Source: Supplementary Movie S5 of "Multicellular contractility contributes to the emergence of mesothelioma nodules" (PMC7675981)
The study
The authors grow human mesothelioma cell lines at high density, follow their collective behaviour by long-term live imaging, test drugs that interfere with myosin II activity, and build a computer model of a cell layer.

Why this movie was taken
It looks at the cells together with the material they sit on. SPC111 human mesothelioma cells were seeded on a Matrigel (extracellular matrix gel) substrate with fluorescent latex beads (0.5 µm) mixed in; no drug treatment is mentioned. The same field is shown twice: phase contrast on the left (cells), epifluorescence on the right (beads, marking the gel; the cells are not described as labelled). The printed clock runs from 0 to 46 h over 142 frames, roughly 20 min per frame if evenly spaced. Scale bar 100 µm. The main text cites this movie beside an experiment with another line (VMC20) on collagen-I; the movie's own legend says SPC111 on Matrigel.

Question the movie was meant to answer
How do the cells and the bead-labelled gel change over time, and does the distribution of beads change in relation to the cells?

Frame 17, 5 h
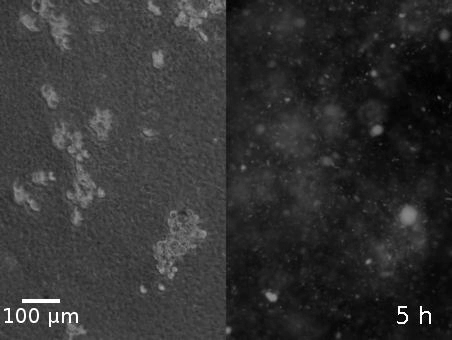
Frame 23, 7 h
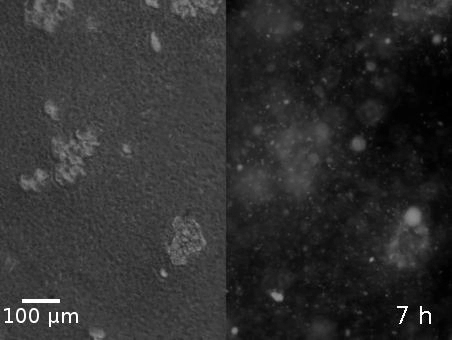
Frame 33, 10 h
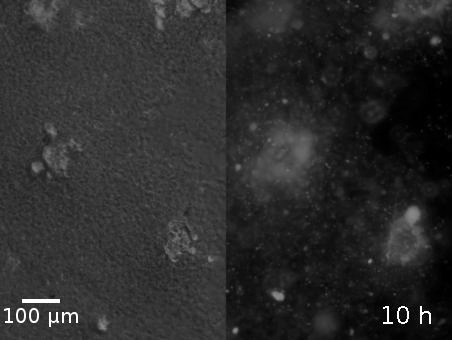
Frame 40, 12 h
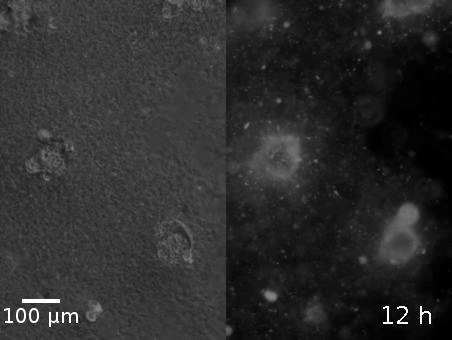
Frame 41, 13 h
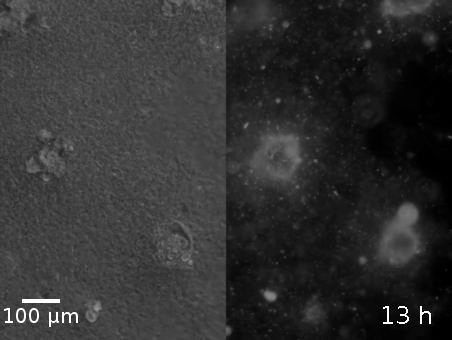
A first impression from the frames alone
The gel reverses direction: carried toward one edge until about 7 h, then creeping back for nearly 40 h. Seen: the bead clump beside the lower cluster travels steadily toward the edge band until about 7 h, then retreats. A coarse contact-sheet reading puts the retreat at roughly 60 µm by 46 h, only about 7 µm of which is the known stage step. The clump at the lower far side, the merged group and the lower cluster also turn back. The concentric ring in the bead-poor zone moves far less over the same period, so stage drift alone is unlikely. The notes record later sideways shifts but not that they undo the early flow. Inference: once the gel toward the edge band stretched thin or tore, the remaining sheet lost that anchor and recoiled slowly, or was re-pulled by aggregates on the other side. Established: matrix gels can be viscoelastic, so a delayed, partial return is plausible. If so, part of the early strain is stored rather than plastic, and late gel movement need not reflect current cell pulling.

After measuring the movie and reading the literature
Dragged gel turns back as a gap opens
In one recording, tumour cells drag a soft bead-marked gel about 150 µm sideways in some 6 hours, and then, while a bare gap opens on that side, every bead that could be followed to the end moves back by 26 µm or more (median 60 µm, up to half of which may be camera drift); whether the gel springs back or is pulled back was not tested.

What cannot be decided comes first. This is one field with one gap, no drug, no cut and no certified dish mark, so the cause of the reversal is untested. Two predictions of simple recoil also failed: most of the gel speeds up for about 5 h after turning, and no release wave spreads from the gap.

The reversal itself is firm. Mesothelioma cells gather into clusters and haul the bead-filled gel to the right at 20-36 µm per hour; a bright clump rides about 176 µm. Then 279 of 281 beads followed through this period show a turning point, and 110 of the 110 that could be held to the end move back by at least 26 µm, median 60 µm. Most turn at 5-6 h, the lower part at about 8 h.

Drift does not explain it, though it may inflate it. The stage steps nearly cancel. Retreat is 44 µm at the left and 85 µm beside the gap, which no rigid shift gives. The concentric ring used as reference shifts back about 25 µm; subtracting all of it leaves 32 µm. The ring also moved with the early flow, so it is probably deep in the gel and the subtraction may be too harsh.

Why turn? The bead-poor gap darkens from 25 to 9 grey levels between frames 13 and 23, just as the beads turn. The return runs opposite to the outward path (median cosine -0.92, n=100), and stretched gel shortens. Beside the gap, in the upper right, the return is fastest at once and then slows, as a released sheet should (n=21). Left and middle slow too, after their initial acceleration, with time constants of 10-15 h. The lower right (n=19) does not slow and has a late burst. From frame 34 to 48 the sheet slides almost rigidly, vertical strain does not reverse and bead-wise magnitudes do not match.

I therefore put partial viscoelastic return at 0.45 and re-pulling by aggregates outside the view at 0.37; both may act. The first reader's 'creeping back for nearly 40 h' is too even, since most of the return falls in the first 15 h.

The source paper uses this movie only for bead uptake into nodules. The same group had already described cell-loaded Matrigel as elastoplastic, tearing, retracting and under tension. What is left as new is a bead-level record of the slow, partial return. Detergent or a myosin blocker at 7 h and 20 h, with dish-fixed marks, would decide.

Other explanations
1. Active re-pull by aggregates beyond the left or top edge after the right-hand pull weakened. FOR: acceleration after the turn, near-rigid sliding, upper beads veering toward the top-edge aggregates, motion that never stops; in the lower right, no decay and a late burst while the lower cluster lengthens. AGAINST: retreat is largest farthest from a left-hand puller; the left and middle slow down almost to rest (left 0.1-0.6 µm/h after 23 h). The pullers are out of view. Probability 0.37.
2. Stage drift as the main cause. FOR: ring shift about 25 µm, visible steps. AGAINST: 10th-90th percentile 37-104 µm in one field; 32 µm remains after ring subtraction. Probability 0.04 as main cause, but it could supply up to about 25 of the 60 µm and most of the late tail.
3. Gel drawn into nodules within view. FOR: late local pull by the lower cluster. AGAINST: beads left of the merged group move away from it (a check map). Probability 0.10.
4. Handling, swelling or temperature. The one large phase-image change is at frames 8-9, well before the turn. Probability 0.04.

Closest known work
Nearest: PMC6834294 (opened), same group. Same: cells and Matrigel move together, the composite is described as elastoplastic, tears into holes, long clusters break and retract, and punctured wounds expand at once, showing tension. Differs: other cell types and no embedded beads in the passages seen; wounds followed for about 2 h. Left as new: bead-level record of a spontaneous reversal in one field, its size and its slow course.
PMC4571640 (opened): latex beads in Matrigel move toward MDCK masses for 24 h and are halted by Y-27632; substrate treated as viscous; no reversal in the passages seen.
PMC10008632 (opened): smooth-muscle sheets open holes by elastic recoil, exponential with about 500 s; no gel beads, far faster.
PMC6472805 (opened): lysis separates elastic from plastic deformation in collagen and fibrin (recoverability index); imposed release.
PMC6414652 (opened): adhesion failure gives sudden recoil of stretched fibre matrices.
PMC5635002 and PMC5037370: search results only.

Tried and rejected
Frame-by-frame template tracking was biased toward whole pixels and replaced by anchored, back-checked tracks, confirmed by unchained matching. Small-template tracking of the ring before frame 12 locked onto a passing clump. Small beads in the dark zone are not dish-fixed; they move left too. A release wave from the gap: not found. Bead-wise outward against return size: no correlation. A single relaxation law for the whole field: rejected, since the lower right does not decay and most of the field first accelerates.

